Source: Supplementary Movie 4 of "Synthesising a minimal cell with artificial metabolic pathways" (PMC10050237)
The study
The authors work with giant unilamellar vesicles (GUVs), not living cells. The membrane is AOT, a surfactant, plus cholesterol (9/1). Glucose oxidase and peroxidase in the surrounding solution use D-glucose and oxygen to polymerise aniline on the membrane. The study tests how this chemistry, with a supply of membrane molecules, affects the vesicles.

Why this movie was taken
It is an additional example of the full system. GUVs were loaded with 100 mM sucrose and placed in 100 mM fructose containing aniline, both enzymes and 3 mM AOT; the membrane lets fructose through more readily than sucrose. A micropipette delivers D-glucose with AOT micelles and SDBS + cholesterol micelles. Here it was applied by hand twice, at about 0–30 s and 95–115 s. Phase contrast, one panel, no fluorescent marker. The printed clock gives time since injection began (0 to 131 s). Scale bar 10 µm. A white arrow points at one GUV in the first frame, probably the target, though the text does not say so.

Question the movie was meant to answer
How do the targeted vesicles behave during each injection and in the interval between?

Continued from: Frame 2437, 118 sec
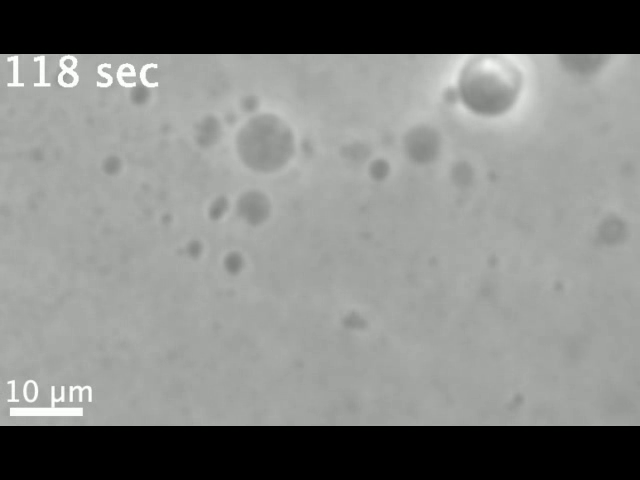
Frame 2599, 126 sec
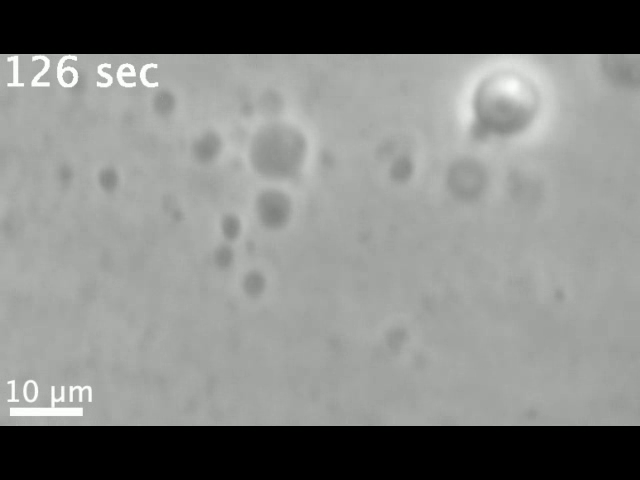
With the second feed over, the cluster loosens without another clear release: no new large sphere leaves the target and no neck or constriction is resolved. The target stays about 8 µm wide, so any continued micelle uptake or fructose entry gives no measurable growth. A small body shows at its rim from about 121 sec, and by 126 sec the outline there is slightly angular; this could be an attached body, a small bud or a corner of slack membrane.

The nearest 5 µm neighbour drifts nearly 1 µm closer, the mottled one recedes from about 8 to 10 µm, and the far one moves from about 21 to 26 µm, centre to centre. Such unequal motion suits free vesicles in residual flow; because the far one keeps receding, its pause after 116 sec was weaker evidence for injection flow than I suggested.

The far neighbour sharpens at 123–125 sec as the target blurs, then the reverse, so they lie at different depths and their paleness does not show sucrose loss. The large, bright-haloed vesicle is the older companion, the target's second daughter; it is now about 9 µm wide and keeps a small body against its rim while that body shifts around it, suggesting adhesion or a hidden tether.

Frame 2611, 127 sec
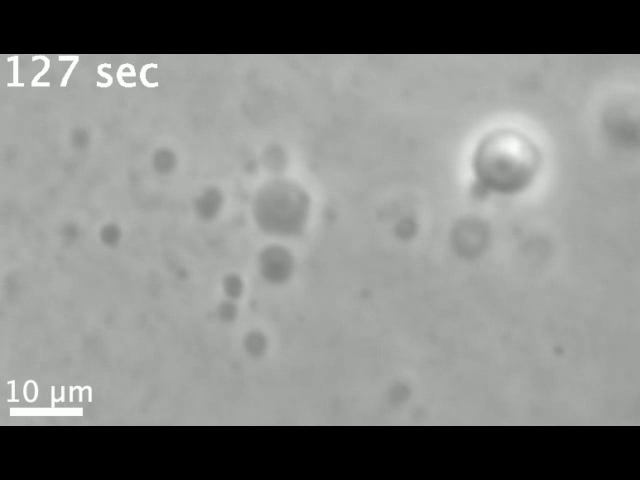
The vesicle cluster stays intact through about a second of rest after the second feed, with no new sphere released. Nearly all bodies shift about 8 µm together, so this is stage recentring; the stretched shapes during it are motion smear, not deformation. The target remains about 8 µm wide. Its nearest neighbour and the mottled one stay near 8 and 10 µm away, centre to centre, within about 0.3 µm, as expected for vesicles in nearly still fluid. No neck is visible.

The target's flattened side and corner persist before and after the move, so they are not made by the motion. Slightly slack membrane, with area in excess of volume, could produce this shape, but small bodies pressed against or overlapping the rim, as already seen there, could too.

The large, bright-haloed older daughter keeps its small rim body in the same place, supporting adhesion or a tether. The dark spot within its outline also persists, probably an enclosed vesicle or a body on its face.

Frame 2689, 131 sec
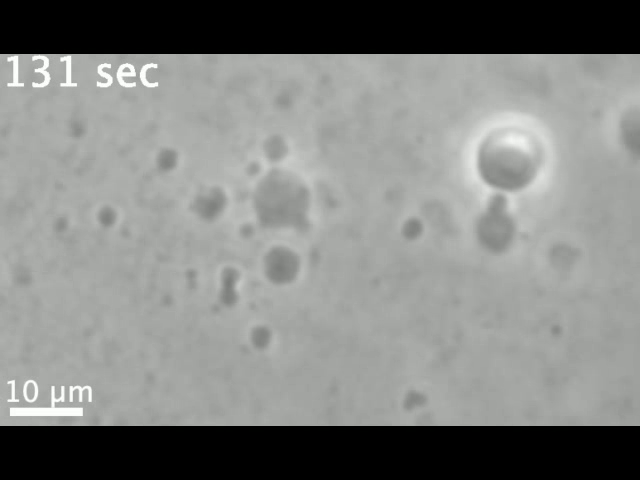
The vesicle system ends in a quiet phase after the second feed, and the dumbbell shapes that form here come from bodies meeting, not from one body dividing. The bright-haloed older daughter and its roughly 5 µm neighbour, a product of the second feed, close from about 11.5 to 10 µm, centre to centre, while the small rim body swings round between them and touches both by 130–131 sec. This bead-like bridge suggests adhesion, though overlap at different depths or a hidden tether remains possible. Two small spheres below the target likewise come together. Still images alone could mistake either for fission, which here is better recognised by a lobe that grows as its parent shrinks.

The target remains about 8 µm wide with a dark spot at its angular corner. This favours a body pressed on or budding from the rim over slack membrane alone, but no neck is resolved. The nearest neighbour drifts about 1 µm farther away, as a free vesicle would.

The bright-haloed vesicle's central spot vanishes on refocusing, so my "enclosed vesicle" reading was too firm. The target has lost width at each clear release and regained none, so it has fed its daughters from its own contents without visibly swelling itself.

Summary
These vesicles are sacs of AOT and cholesterol that hold sucrose, with no phospholipid or genes. Glucose oxidase and peroxidase outside should use injected glucose to make polyaniline on the membrane, while injected micelles supply new membrane. Fructose entering with water should supply volume. The movie shows shape, size and position, but not this chemistry.

The target began as a sphere about 9.6 µm wide. During the first injection it budded twice: a lobe rose from its rim at 5–7 s and another at 27–29 s, each rounding into a sphere about 5 µm across as the target shrank, to 9.0 and then 8.55 µm. From about 40 to 90 s it held near 8.5 µm, while the first daughter swelled from 6.6 µm (17 s) to 9.0 µm (76 s) and the second from 5 µm (29 s) to 8.4 µm (80 s). The second daughter moved off after about 90 s. Around the second injection small bodies came and went at the target's rim, and two lobes became spheres of about 4 µm (101–103 and 105–107 s). By 131 s the target was about 8 µm wide, slightly angular and ringed by separate bodies.

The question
During each injection the target divides by budding: twice at 5–7 and 27–29 s, then again at 101–103 and 105–107 s with smaller daughters. In the first two divisions the target loses about the volume its daughter contains, which makes arrival from another depth unlikely; in the second feed the match is looser. Fine necks are not resolved, so the moment of scission is unknown, and the 2–4 µm bodies, some present before the second feed, are of uncertain origin. In the interval no large sphere forms, although defocus hides some moments, but the system is not idle: both daughters swell while their parent does not. The 0, 17, 22, 76, 109 and 131 s frames show this sequence. The authors' description agrees: two cycles in the first feed, more in the second, with a larger size difference between daughters. Without a feed lacking glucose or micelles here, the timing links division to injection but does not separate chemistry, membrane supply and flow.

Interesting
First, each early division costs almost 20% more membrane and no new volume. Membrane supply therefore looks like the step that triggers budding, with fructose refilling the daughters afterwards. Confidence is moderate to high for the volumes, lower for the cause. Membrane and lumen dyes with fast three-dimensional imaging, and micelle-free and glucose-free pulses, would test it.

Second, the daughters swell and the parent does not. The first gains about 2.5-fold and the second over fourfold in volume, staying round, while an unmarked vesicle that began at similar size widens only about 10%. Fructose should reach all of them, so the supply of new membrane may limit swelling, and the parent may spend its share on small buds. I am fairly sure of the difference, not of the reason. Tracking sizes with fructose replaced by sucrose, or with micelles withheld, would help.

Third, the second feed yields smaller, more numerous spheres, and some bodies stay at rims, one bridging two vesicles at 130–131 s. Accumulated polymer or cholesterol-rich patches might favour small buds and make membranes sticky, but injection strength, tethers or overlap are alternatives. Confidence is low. Repeated metered pulses, optical tweezers and Raman imaging for polyaniline, with and without aniline, could distinguish them.

